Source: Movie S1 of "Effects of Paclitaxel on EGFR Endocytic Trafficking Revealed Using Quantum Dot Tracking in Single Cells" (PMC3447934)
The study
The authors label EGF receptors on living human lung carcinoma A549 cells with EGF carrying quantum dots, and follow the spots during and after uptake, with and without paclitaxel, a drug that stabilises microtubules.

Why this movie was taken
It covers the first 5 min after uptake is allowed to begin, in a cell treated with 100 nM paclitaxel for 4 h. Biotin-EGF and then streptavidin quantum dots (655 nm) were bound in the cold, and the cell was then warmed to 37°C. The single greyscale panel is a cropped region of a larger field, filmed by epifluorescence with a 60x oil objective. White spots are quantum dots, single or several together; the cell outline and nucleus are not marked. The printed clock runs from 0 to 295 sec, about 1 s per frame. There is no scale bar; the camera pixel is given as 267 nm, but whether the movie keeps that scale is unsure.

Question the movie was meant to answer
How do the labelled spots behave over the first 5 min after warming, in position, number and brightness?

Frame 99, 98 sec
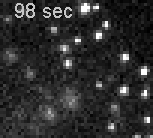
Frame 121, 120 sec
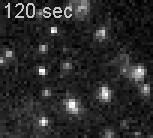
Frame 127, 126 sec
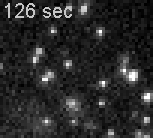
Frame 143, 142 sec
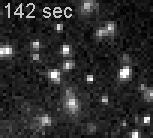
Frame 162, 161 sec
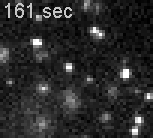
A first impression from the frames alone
Rapid one-way run of a bright labelled cluster only two minutes after warming, in a paclitaxel-treated cell. Seen: one of three spots that emerge from the 120 s blob advances every second from 123 to 129 s, about 8.5 µm at roughly 1.6 µm/s if 267 nm per pixel holds, then stops, while its two neighbours stay. It dims at 126 s and recovers. Known: sustained motion in one direction at this speed fits motor transport and not receptor diffusion. Inference: label can be internalised and loaded onto a motor within about 2 min despite 4 h of paclitaxel, so a later failure to gather centrally need not mean that motors cannot run. The mid-run dimming might mark a change of height, such as stepping between tracks.

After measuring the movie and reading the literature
A labelled receptor spot sprints inward, then pauses
About two minutes after warming, in the one paclitaxel-treated cell filmed, a single labelled receptor spot crossed about 8.6 micrometres in 6 seconds and then paused, a movement that looks like motor-driven transport although the motor, its track and uptake into the cell were not tested.

What is missing comes first. Nothing in these files tests whether the spot is inside the cell, which motor moves it, or whether it rides a microtubule. It is one run, in one treated cell, and no movie of an untreated cell at this stage is available.

The run itself is real. About two minutes after warming, a bright spot on the right of the field leaves its neighbours and crosses most of the frame in six seconds. The movie is a threefold enlarged crop, and the bars in Fig 1 support 0.27-0.28 µm per native pixel. The net distance is 8.6 µm at a mean of 1.6 µm/s, with no turn above 44°. The four mid-run sites are each bright for one second and dark for four seconds either side. Only 0.3% of frame-shuffled copies contain four such spots in line; an earlier, looser version of the test was less decisive. There is no image drift, and several other spots barely move.

Three details change. The spot pauses for about three seconds and then vanishes, so it does not simply stop. The blob it leaves is mainly two overlapping spots. The dim images are compact and one occurs at rest, so blinking of a few quantum dots explains the dimming better than a change of height.

Motor transport of a vesicle on a microtubule is the best account, at about 0.75. Early endosomes in untreated cells make long passages at this speed, and EGF-bearing endosomes move inward with dynein within 2-7 min. A cluster that came loose and drifted is not excluded, though it would have had to stay in a thin focal layer near the glass.

That motors run under paclitaxel is not new. The source measures runs up to 8 µm in treated cells, slower on average than in controls, and its Fig 1E shows another fast move in this same movie. What it does not report is this run or any directed motion in the first five minutes, a stage its model assigns to actin. The run is about twice the paper's treated mean for its length, but single treated velocities reach that range. One event cannot contradict the average. Directed-run counts from the original 10 Hz recordings of the first five minutes, treated, control and nocodazole, would decide it.

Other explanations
1. Different dots blinking in turn. For: dots blink here (Fig 1D). Against: mid-run sites lit once each, in order; 0.3% of shuffles match. 0.02.
2. A cluster detached from the surface, carried by a current and sticking again. For: no wash or quencher; it vanishes at 133 s; attached neighbours would not move either, so their stillness does not exclude it. Against: it stays compact throughout, in a focal layer the authors give as 1 µm above the glass and under 1 µm deep (Fig S2 legend), although the cell edge is thin; rests before and after; free label was washed off. 0.12.
3. Actin or myosin movement, or surface flow. For: the source ties early transport and fusion to actin (cytochalasin; Fig 6). Against: 8.6 µm at 1.6 µm/s is long and fast for these (established knowledge, not tested here). 0.08.
4. Membrane diffusion. Against: straightness 0.90, P = 0.002 uncorrected. 0.03.
5. Dimming as a height change or track switch. Against: both dim images are compact and one occurs at rest. Blinking of a few dots 0.8, height change 0.15.

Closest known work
Nearest: PMC3447934 (the source, opened). Same label, cell line and drug; directed runs under paclitaxel measured from 5 min on, up to 8 µm, and a fast short move in this same movie. Left as new: one 8.6 µm run inside the first 5 min, undescribed, at about twice the paper's paclitaxel mean for that length.
PMC7889693 (opened by passages): in HeLa, EGF-bearing endosomes tracked 2-7 min after EGF show faster, prominent inward movement that depends on dynein. Differs: no paclitaxel, no quantum dots.
PMC3167862 (opened by passages): Rab5 endosomes make their longest passages at 1-2 µm/s; dynein drives nearly all long inward ones. Differs: no paclitaxel.
PMC4868738, PMC5546484 (not opened, abstracts): uptake of EGF quantum dots; no matching single run in the abstract.

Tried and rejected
Blinking in turn: rejected. Drift and repeated frames: none. Wrong scale: rejected. First chain finder: too strict for the run's ends, with 20% of shuffles giving a four-point chain at its loose setting; replaced by the single-frame-site test, which gave 0.3%; one version in between gave no output. Height change for the dimming: not supported. Identity with the Fig 1E event: rejected, that one is at 155 s in the upper left. S2 and S3: 30 s frames. Nearest-neighbour check of other spots between frames 124 and 130: several under 1 px, but in crowded spots matches of 3-4 px are ambiguous. Searches on paclitaxel and endosome motility found no closer paper.

